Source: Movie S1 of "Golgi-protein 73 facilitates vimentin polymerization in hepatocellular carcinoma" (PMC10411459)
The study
The authors look for proteins that interact with GP73, a cis-Golgi-resident membrane protein highly expressed in hepatocellular carcinoma, and ask how GP73 relates to vimentin, an intermediate filament protein, and to cancer cell migration. They use liver cancer cell lines, 293T cells, mice and patient samples.

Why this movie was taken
It is the live-cell imaging part of the work on GP73 and vimentin. Human 293T cells were co-transfected for 48 h with GP73-GFP (green) and vimentin-OFP (orange-red) and filmed by structural illumination microscopy with 488 nm and 561 nm excitation. There is one panel, with the two colours merged. The methods give one image every 5 s for 5 min, but no clock is visible in the first and last frames and the playback rate is not stated, so the exact time span of this file is unsure. No scale bar is visible in those frames. No drug or knockdown is mentioned.

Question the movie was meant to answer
How do GP73-GFP and vimentin-OFP structures behave over time in living cells, and how are they positioned relative to each other?

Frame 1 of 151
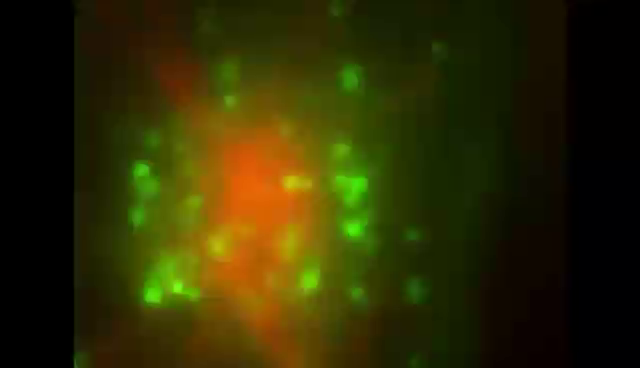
This 293T cell carries GP73-GFP on membrane compartments and vimentin-OFP in its intermediate filament network. GP73 normally sits in the cis-Golgi membrane, and other work shows that it also cycles through endosomes and that its lumenal domain can be cut off by furin and secreted. Vimentin assembles into flexible filaments that typically concentrate around the nucleus and Golgi and extend outward along microtubules, helping to position organelles and support migration. The movie asks whether GP73-bearing membranes move with, toward or independently of vimentin.

At the start, vimentin-OFP is concentrated in one dense central mass, with broad extensions leaving it on opposite sides; this is probably a juxtanuclear accumulation of filaments, possibly bundled by overexpression, but single filaments are not resolved. GP73-GFP occupies many separate puncta and small clusters rather than one compact Golgi ribbon. These could be Golgi fragments, transport carriers or endosomes, perhaps exaggerated by overexpression. Most of them flank the vimentin mass, the brightest forming groups on either side, while a few lie over it or at its edge, where the two signals mix. At this blur, such overlap shows proximity in projection, not binding; shared movement over time would be stronger evidence of association.

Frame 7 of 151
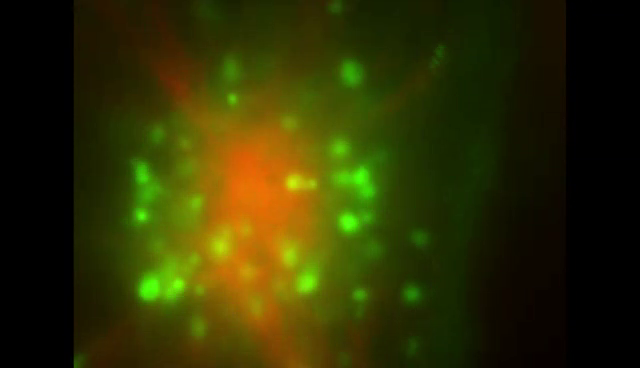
The GP73-bearing membranes make small, local rearrangements while the vimentin scaffold holds still. The picture hardly changes until the last step, so this is probably one acquisition interval, seconds rather than a gradual drift. In that step the GP73 cluster beside the vimentin mass changes its arrangement, and the large punctum next to it shifts slightly. Neighbours move by different amounts, which argues against drift of the whole cell and suggests short motor-driven or confined movements of separate carriers or Golgi fragments. The paired puncta over the vimentin mass stay almost in place, as expected if they were tethered or caged there, but one step cannot show this.

A GP73 punctum at the tip of a thin vimentin extension now looks striped, probably because it moved during the multi-exposure acquisition. Faint puncta that newly appear, and the rounder outlines, may partly reflect clearing video compression, so I would not call them new carriers or fusion.

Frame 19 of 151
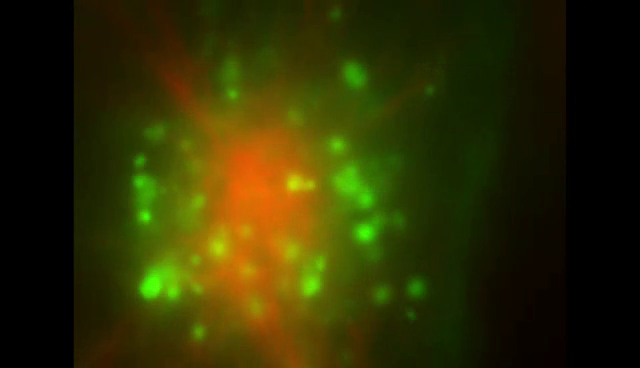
The GP73-bearing membranes now show a difference in mobility: those lying over the vimentin mass stay almost fixed, while many beside it move. The change comes in two steps. The cluster flanking the vimentin mass rearranges, its large bright punctum shifts outward, and a smaller one further down also moves away from the filaments. At the lower edge of the mass, a small GP73 punctum becomes distinct next to a larger one and then moves further from it. This could be budding, or just the separation of two overlapping carriers.

The punctum near the tip of the thin vimentin extension, striped earlier, is now compact; it moved back toward the cell centre, then shifted sideways. This supports motion as the cause of the stripes. Its motor track is probably a microtubule, which is not labelled.

The paired puncta over vimentin have now held through several steps, which strengthens the case for tethering or crowding there. However, some outlying puncta are also nearly still, so vimentin contact alone need not explain it.

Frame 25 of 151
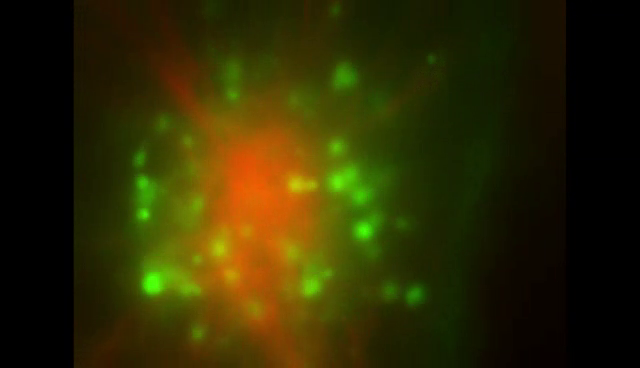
GP73-bearing membranes rearrange again in one step, and this time one lying over the vimentin mass moves too. In the lower part of the mass, a punctum shifts sideways while its neighbours and the paired puncta above stay nearly fixed. This corrects my earlier contrast: overlap with vimentin does not always mean immobility. The mobile carrier may lie above or below the filaments, or be only loosely held.

Around the mass, movements differ in direction, as expected of separate carriers on microtubules rather than whole-cell drift. The large outlying punctum near the upper part of the mass moves inward, while the small one near the thin vimentin extension reverses and runs back outward to the extension's tip, one of the longest moves in this step. Such a reversal fits opposing motors on an unlabelled microtubule. Part of the flanking cluster separates into distinct puncta, one closer to vimentin. On the opposite side, a small punctum leaves the brightest one and joins another nearer the filaments; contact or overlap is as likely as fusion.

The main vimentin scaffold keeps its shape, so these movements do not require it to be remodelled on a large scale.

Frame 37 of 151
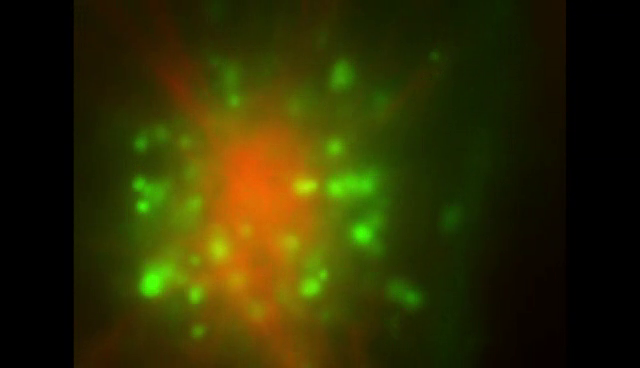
GP73-bearing membranes regroup in two quick steps, the first larger, while the vimentin mass keeps its shape. The cluster flanking the mass lines up into a short row pointing away from it. This could be carriers gathering on one radial microtubule, or a continuous tubule, which this blur cannot distinguish.

The paired GP73 puncta over vimentin draw together into one compact spot in the first step, so my earlier picture of them as nearly fixed needs softening: they remain in the same region but can move relative to each other. Closer contact, overlap in depth or fusion would all look like this.

Two outlying puncta also come together, and on the opposite side a small one moves along the flank while another becomes distinct below the brightest group. A faint punctum beside the cluster is lost as a dim one appears nearer the cell edge; this may be one carrier running outward, or a different one entering focus. Overall, GP73 membranes reorganise locally without matching vimentin movement.

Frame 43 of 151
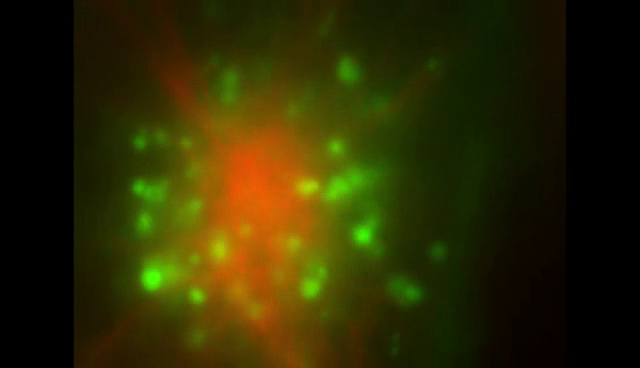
GP73-bearing membranes next to the vimentin mass reorganise again in a single step, while the mass and its extensions keep their shape. The row of GP73 membranes pointing away from the filaments shortens and tilts, its inner end now closer to the compact spot over vimentin and its outer end fainter. This weakens my idea of carriers lined up on one fixed radial microtubule: a bending microtubule, a flexible tubule, or separate carriers moving independently would fit better.

The dim GP73 punctum near the cell edge has moved along the periphery and slightly inward, so it is probably a real mobile carrier, though its origin stays unsettled. On the opposite flank, one of two neighbouring puncta moves away from its partner toward the brightest group. Another, below the mass, becomes fainter and more diffuse, most simply by leaving focus.

The compact spot over vimentin hardly moves, consistent with local confinement, but several outlying puncta are just as still.

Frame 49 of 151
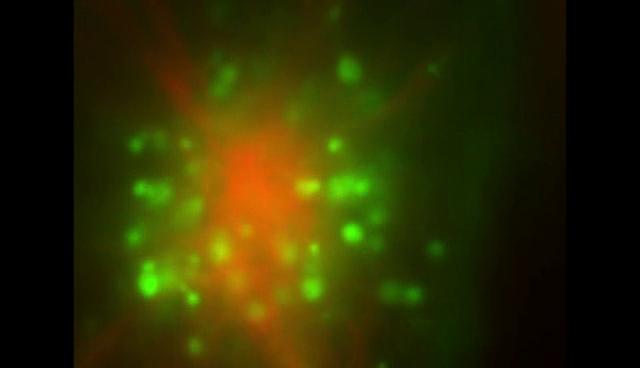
Several GP73-bearing membranes separate from close neighbours in one step, while the vimentin mass and its extensions keep their shape. The bright punctum on the flank moves toward the filaments and leaves behind two dim puncta that had looked like its tails, so these were probably separate, overlapping compartments. Below it, the small punctum at the edge of the mass moves away from its larger partner, with a faint bridge between them. This could be a membrane tubule being drawn out by a motor before fission, or a third dim carrier in between.

On the opposite flank, a thin GP73 strand now runs from a small punctum toward the brightest group. It may be a tubule, or a trail left by movement during acquisition.

The row beside the compact spot swings again, its outer end brighter, so the earlier fading was not lasting loss of GP73 membrane. The compact spot itself holds its place, supporting local confinement there, though not direct binding to vimentin.

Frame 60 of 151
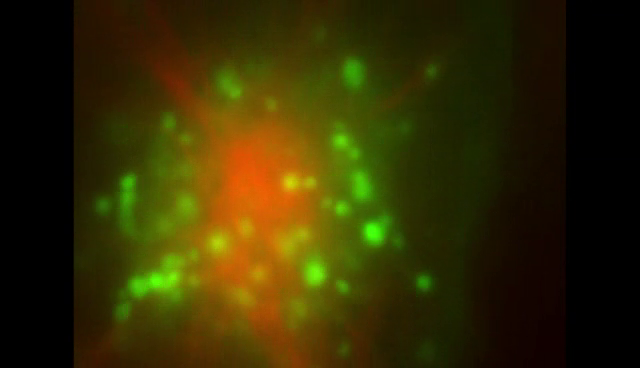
GP73-bearing membranes beside the vimentin mass reorganise in one ordinary step, and then the file jumps to an image that does not follow from it. In the first step, the row beside the compact spot breaks up, its inner part shifting along the vimentin edge, while the bright flanking punctum moves back outward. The small punctum lower down returns close to its larger partner, which weakens my suggestion of a tubule being drawn out before fission.

At frame 60 almost every GP73 position changes at once: the pattern correlates only 0.34 with the image before, against at least 0.70 in every earlier step. The vimentin mass, so far nearly still, also jumps about five times farther than before and is 11% brighter. Separate carriers and their scaffold would hardly change together like this in one interval, so this image probably comes from another part of the recording, and its differences should not be read as transport, splitting or fusion.

Taken alone, it shows GP73 membranes in a loose chain along one flank and a curved structure on the other, possibly a tubule or aligned carriers. Two separate puncta lie over vimentin near where the compact spot was, but this does not show that the spot came apart.

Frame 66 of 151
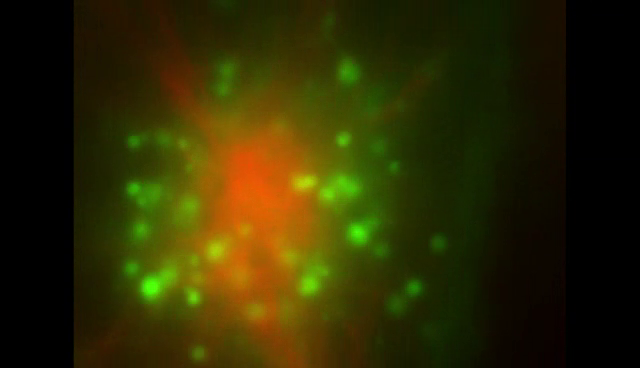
GP73-bearing membranes are back almost where they were before frame 60, so the image in frames 60–65 is out of sequence and the real interval runs from frame 59 to here. The GP73 pattern correlates 0.84 with frame 59 but only 0.31 with frame 65, and the vimentin mass shifts back by the amount it had jumped. A genuine rearrangement of so many separate carriers would not undo itself in one step.

Against frame 59, the movements are small and local. The bright flanking punctum and its dim lower neighbour hold their places while the tail-like companion closes up on the bright one. In the cluster above, the outer member draws inward until it touches the others. The compact spot over vimentin stays as it was, extending its local confinement, and the small companion at the lower edge of the mass becomes broader and less distinct.

On the opposite flank, one small punctum slides along the mass and another edges outward from the brightest one. An outlying dim punctum also moves outward. The striped punctum near the thin extension's tip is no longer distinct, and two puncta become clear farther down the flank; these could be carriers arriving or entering focus.

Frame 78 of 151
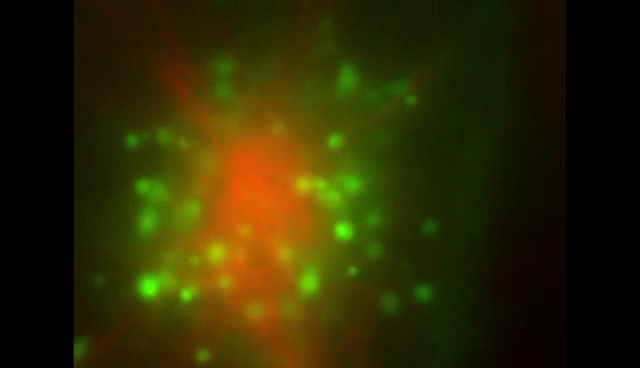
GP73-bearing membranes regroup in two steps, while the vimentin mass and main extensions keep their shape. In the first, the paired puncta at the vimentin edge part: one stays while its partner moves out toward the flanking cluster, and they later form a nearly continuous chain. Confinement there is therefore not permanent for every carrier. The small companion of the punctum at the lower edge is no longer distinct, through overlap, fusion or departure.

In the second step, the bright flanking punctum moves inward and again leaves its dim tail behind, as it did at frame 49, so any link between them is loose or they are separate carriers. A small, sharp punctum appears below it where a diffuse one lay, perhaps by coming into focus.

GP73 puncta also gather near the thin vimentin extension, one ending close to it, so carriers visit this area repeatedly, probably along unlabelled microtubules. A faint strand reaching outward from a nearby large punctum may be a membrane tubule. These exchanges show transient proximity to vimentin, not stable co-movement.

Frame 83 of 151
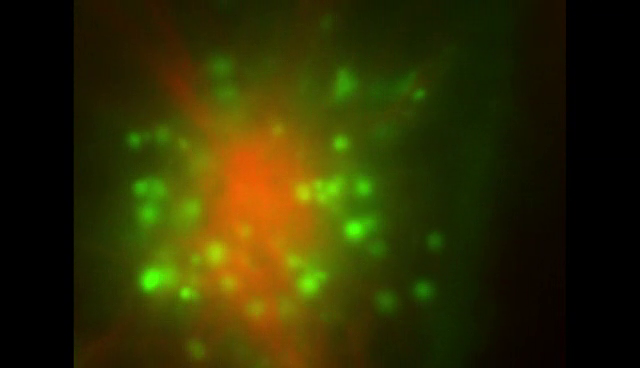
GP73-bearing membranes regroup in one step, several now moving outward from the vimentin mass, whose overall shape holds. The near-continuous chain breaks: its outer punctum separates and moves away, while the inner members bunch up and the spot at the vimentin edge slides slightly along it. The chain was therefore probably a set of touching carriers, not a stable tubule.

The bright flanking punctum reverses its inward run and meets its dim companion again. Such back-and-forth travel fits opposing dynein and kinesin activity on unlabelled microtubules, though an elastic tether between the two remains possible.

Lower down, a punctum over vimentin shifts toward the large one at the mass's edge, which again has a small companion. The sharp punctum that lay nearby is gone, so it may have moved in to become that companion, but the gap is too long to track it. Near the thin vimentin extension, a punctum moves outward roughly parallel to it, consistent with a microtubule running alongside. The faint strand from the neighbouring large punctum is mostly lost, so any tubule was short-lived or left focus.

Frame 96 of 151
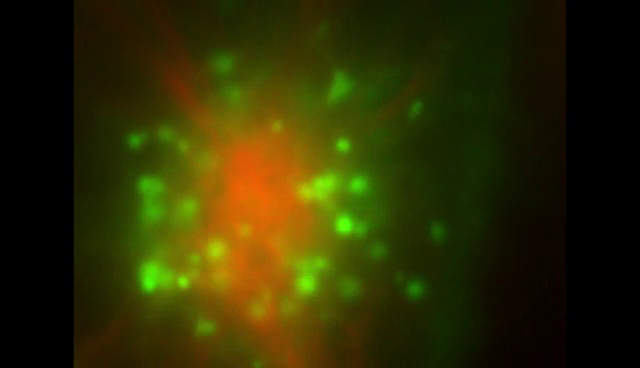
GP73-bearing membranes keep making short, reversible runs in two quick steps, many of them inward, while the vimentin mass holds its shape. The bright flanking punctum first runs inward ahead of its dim companion, then slips partway back as the companion moves in to meet it. Both still end closer to the filaments, so an elastic link or two carriers sharing a microtubule remains possible. Farther out, two puncta also move inward while a third slides along the periphery, which argues against whole-cell drift.

At the lower edge of the mass, the small companion moves away from its large partner, and GP73 signal then links it to where a vimentin-overlapping punctum had been. This looks like partner exchange, though overlap in depth could mimic it. On the opposite flank, the brightest compartment stretches or resolves into two touching ones.

Near the thin vimentin extension, diffuse GP73 signal fades and the small punctum elongates and returns inward, so its association there was again brief. The spot at the mass's edge stays put as the neighbouring cluster packs against it, consistent with local confinement.

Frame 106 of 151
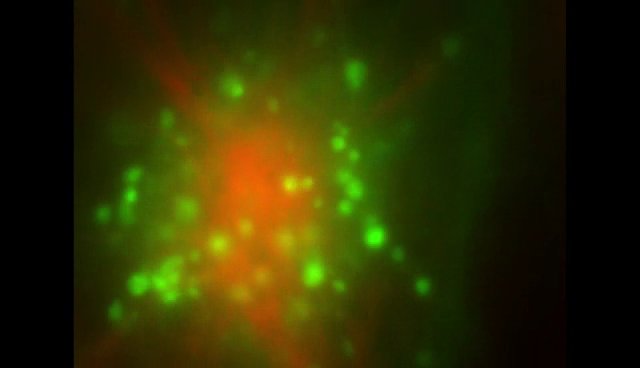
GP73-bearing membranes reorganise in one ordinary step, and then the file jumps again. In the first, the dim companion swings from the outer side of the bright flanking punctum to its flank-parallel side without parting, the spot at the vimentin edge slides along that edge with its cluster still packed against it, and the outermost member of that group moves outward. The punctum near the thin vimentin extension moves farther inward.

At frame 106 the GP73 pattern correlates only 0.14 with the image before but 0.81 with the one in frames 60–65, and the vimentin mass jumps too. This image therefore belongs directly after frame 60, and the packed cluster was not seen to break up.

Compared with frame 60, the changes are modest. The pair over vimentin and two puncta lower over the mass hold nearly still, consistent with local confinement but not proof of binding. The curved structure on the opposite flank resolves into separate puncta, favouring aligned carriers over a stable tubule, and the string beside it spreads. The bright flanking punctum edges along the flank. A punctum that lay on the thin extension is no longer there, while a dim one sits beyond its far end; an outward run by one carrier would explain both.

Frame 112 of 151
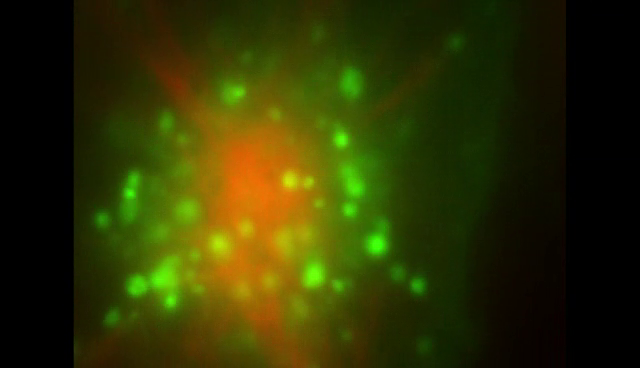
GP73-bearing membranes make another set of short, local movements in a single step, with the vimentin mass and extensions unchanged. The pair over vimentin stays in place with its two puncta still distinct, extending its local confinement, while beside it the loose chain regroups. The small punctum between the chain's upper and middle members is no longer distinct as the upper one brightens and the middle two overlap more, so it probably joined a neighbour, by contact, fusion or overlap in depth.

The bright flanking punctum slides along the flank and its dim companion swings to its outer side without parting, favouring a flexible link. Beyond them, two puncta approach each other. Another carrier lower over vimentin shifts sideways, again showing that overlap alone does not immobilise GP73 membranes.

On the opposite flank, the brightest group compacts as one member separates slightly. The punctum at the thin extension's far end is sharper and a little farther out, so it is a real compartment there, though outward transport and focus change remain hard to separate.

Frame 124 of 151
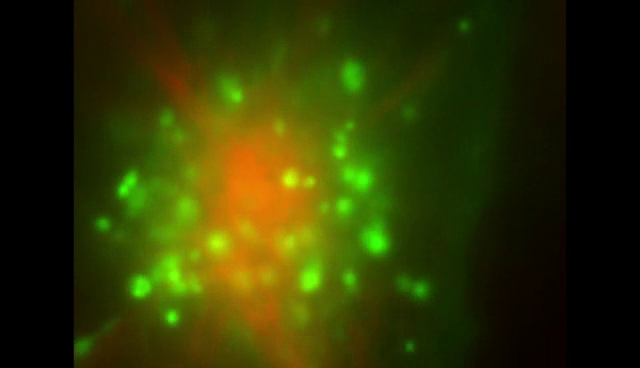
GP73-bearing membranes disperse in two quick steps, and two carriers make outward runs in line with vimentin extensions. On the flank with the brightest group, the outermost punctum edges outward, then runs farther toward the periphery along a faint vimentin extension, trailing a thin strand. The strand could be a drawn-out membrane tubule or motion during acquisition. The punctum at the far end of the thin extension also moves farther out, now favouring real outward transport over focus change alone. Kinesin on microtubules running alongside vimentin would explain both; the filaments themselves are not motor tracks.

A small punctum first presses against the brightest group, then separates outward from it, showing that such contact need not lead to fusion. Across the mass, the chain resolves into more distinct compartments, while the bright flanking punctum and its companion overlap again.

The pair over vimentin holds its place and spacing through both steps, strengthening the case for local retention, though not direct binding. The mass keeps its shape.

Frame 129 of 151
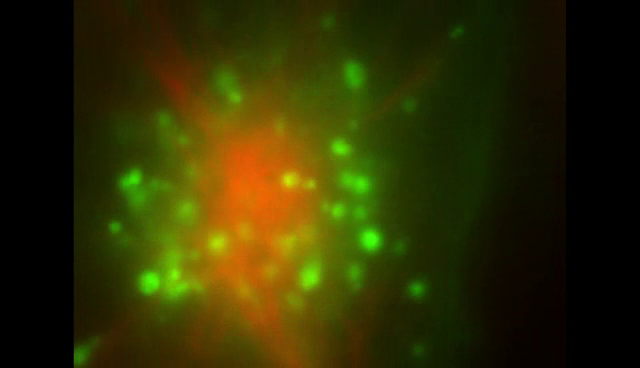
GP73-bearing membranes regroup in one step, and several on the brightest-group flank move inward: the large punctum presses closer to its cluster and an outer one shifts toward the vimentin mass. A small punctum below that cluster is no longer distinct, so it may have joined it or left focus. The strand behind the outbound carrier there shortens, fitting a recoiling tubule or reduced motion blur.

The punctum beyond the thin vimentin extension elongates and reverses inward along its line, so its outward transport was not sustained; opposing motors on an unlabelled microtubule probably explain this. On the same side, the upper chain members gather into one bright spot, while the bright flanking punctum becomes compact. A dim punctum appears outside it: either its companion detaching, which would weaken the physical link, or another carrier, such as the dim one no longer seen beside the outlying punctum.

The pair over vimentin again holds its place and spacing, extending its local retention. The mass keeps its shape; its purer vimentin signal reflects GFP that is about 15% dimmer across the image after brightening in the last one, with vimentin unchanged. Such a fluctuation is neither filament accumulation nor steady bleaching.

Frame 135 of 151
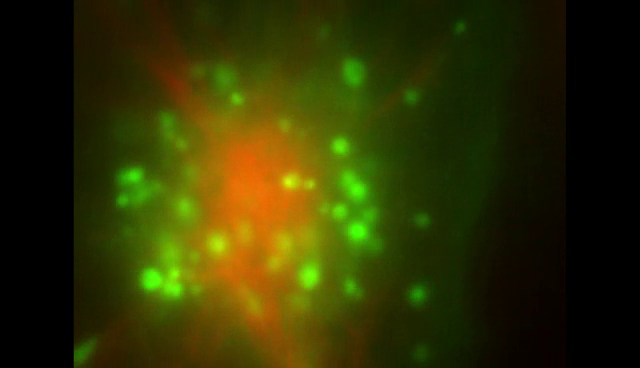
GP73-bearing membranes make another round of short, independently directed movements in one step, while the vimentin mass keeps its shape. The bright flanking punctum runs back toward the filaments, and a dim punctum now touches its outer side as another appears farther out. The companion may have followed it inward, supporting a link, or it may have escaped outward while a different carrier came into view; the gap is too long to decide. Just above, two touching puncta pivot to lie along the flank without parting, as joined or tethered compartments might.

On the opposite flank, the outermost punctum moves up to the neighbouring cluster, where it stays distinct, so this is docking or crowding rather than fusion. Beyond the thin vimentin extension, the punctum is compact again and slightly farther out, so its inward reversal was also brief, fitting opposing motors on an unlabelled microtubule. The pair over vimentin still holds its place and spacing, extending its local retention without showing direct binding.

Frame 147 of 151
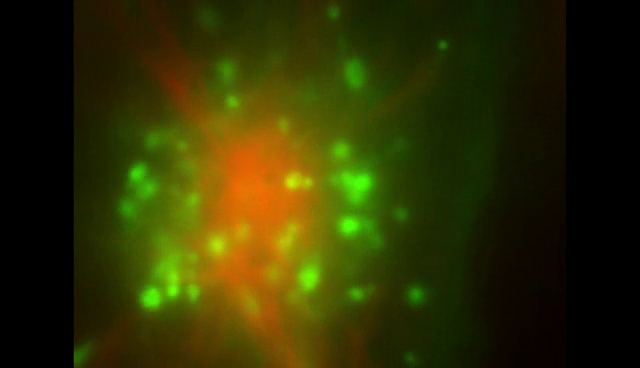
GP73-bearing membranes keep making short, independent runs in two quick steps, while the vimentin mass keeps its shape. In the first, the punctum beyond the thin vimentin extension reverses inward again and stops near its tip, and an outlying carrier also moves toward the mass. A third, near the upper large punctum, runs outward, so whole-cell drift cannot explain this.

The bright flanking punctum also moves inward, leaving dim GP73 signal outside it; any link to a companion is therefore loose or temporary. Its small inner neighbour then joins the chain above, by contact or fusion. On the opposite flank, one cluster compacts, then spreads into three puncta, while the large punctum separates from the brightest group, supporting clustering rather than one stable compartment.

The pair over vimentin stays put but draws closer together, so its place is retained while its spacing is not. Nearby, an elongated GP73 signal resolves into two puncta, showing continued mobility over vimentin.

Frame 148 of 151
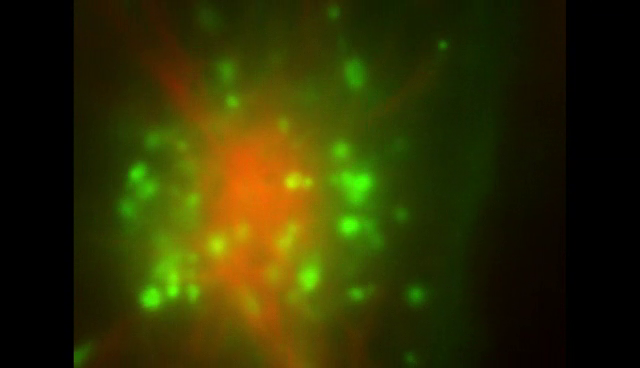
Neither the GP73-bearing membranes nor the vimentin network visibly changes over this interval. The pair over the vimentin mass, the flanking clusters and the punctum near the tip of the thin vimentin extension all keep their places and spacing. Since even the carriers that were moving a moment ago are still, this is most likely the same acquired image shown again, and not a pause in transport. It therefore adds no evidence that the pair is tethered to vimentin.

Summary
The cell keeps GP73-GFP on many separate compartments, probably endosomes or Golgi-derived carriers, around a dense, nearly stationary vimentin-OFP mass. The file holds 26 distinct images, each shown for about six frames; at 5 s per image it spans about two minutes.

The images are not filed in the order they were taken. The image in frames 60–65 does not fit its neighbours (GP73 pattern correlation 0.34 and 0.31) but matches frame 106 (0.81), frame 59 continues into frame 66 (0.84), and the last image continues into frame 1 (0.82). The order 60–65, 106–151, 1–59, 66–105 leaves every neighbouring pair at 0.67 or higher, with no sudden vimentin jump. It is what results if numbered images are sorted as text (10–19, 1, 20–26, 2–9). Time therefore probably runs forward within each block, and the large jumps at frames 60, 66 and 106 are splices, not cell events.

In that order, two puncta over the vimentin edge stay put (60–65, 106–151, 1–30), draw into one spot (31–59, 66–71), then part as one leaves (72–82), while neighbours pack against the other (83–105). A carrier runs out past the thin vimentin extension (60, 106–128), then returns inward along its line with brief reversals (129–151, 1–59).

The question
The movie answers this partly. GP73 compartments make short, often reversible runs while vimentin keeps its shape, drifting by about 3% of its width over the whole recording. Most lie beside the mass and some over it. Those over vimentin typically move half as far per image as the others, and this holds in all 25 steps of the corrected order. Proximity is still mixed: a partner leaves the vimentin edge at frames 72–78, and other overlapping carriers move (frames 25, 112 and 147). Sustained co-movement is not seen, and a stationary scaffold gives little chance to detect it. Binding cannot be judged from blurred, overexpressed proteins without depth information or controls, and nothing here tests migration.

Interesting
1. GP73 compartments over vimentin move about half as far per image as those outside it. The filament mesh may tether or crowd them; in other cells vimentin arrests caveolin-1 vesicles (PMC7650580). However, the mass also occupies the cell's central region, and the same few compartments are counted repeatedly. Confidence is high for the difference, low for vimentin as its cause. Three-dimensional tracking with and without vimentin, or with a GP73 mutant that cannot bind it, would test this.

2. One probable carrier travels outward beyond a vimentin extension and then back along its line. Opposing kinesin and dynein on microtubules alongside vimentin would explain this. Confidence is moderate for the excursion, low for the track. A live microtubule label, nocodazole and motor inhibition would test it.

3. GP73 surrounds a compact vimentin mass instead of forming a Golgi ribbon. In other cells the Golgi sits embedded in vimentin mesh (PMC10617613). The paper's caption calls the GP73-GFP internalized, and GP73 is known to traffic through endosomes (PMC3226628), so endosomal GP73 is plausible; Golgi dispersal or an aggresome-like vimentin accumulation from overexpression is also possible. Confidence is high for the arrangement, low for its cause. Endogenous tagging, with Golgi, endosome, centrosome and aggresome markers, would distinguish these.

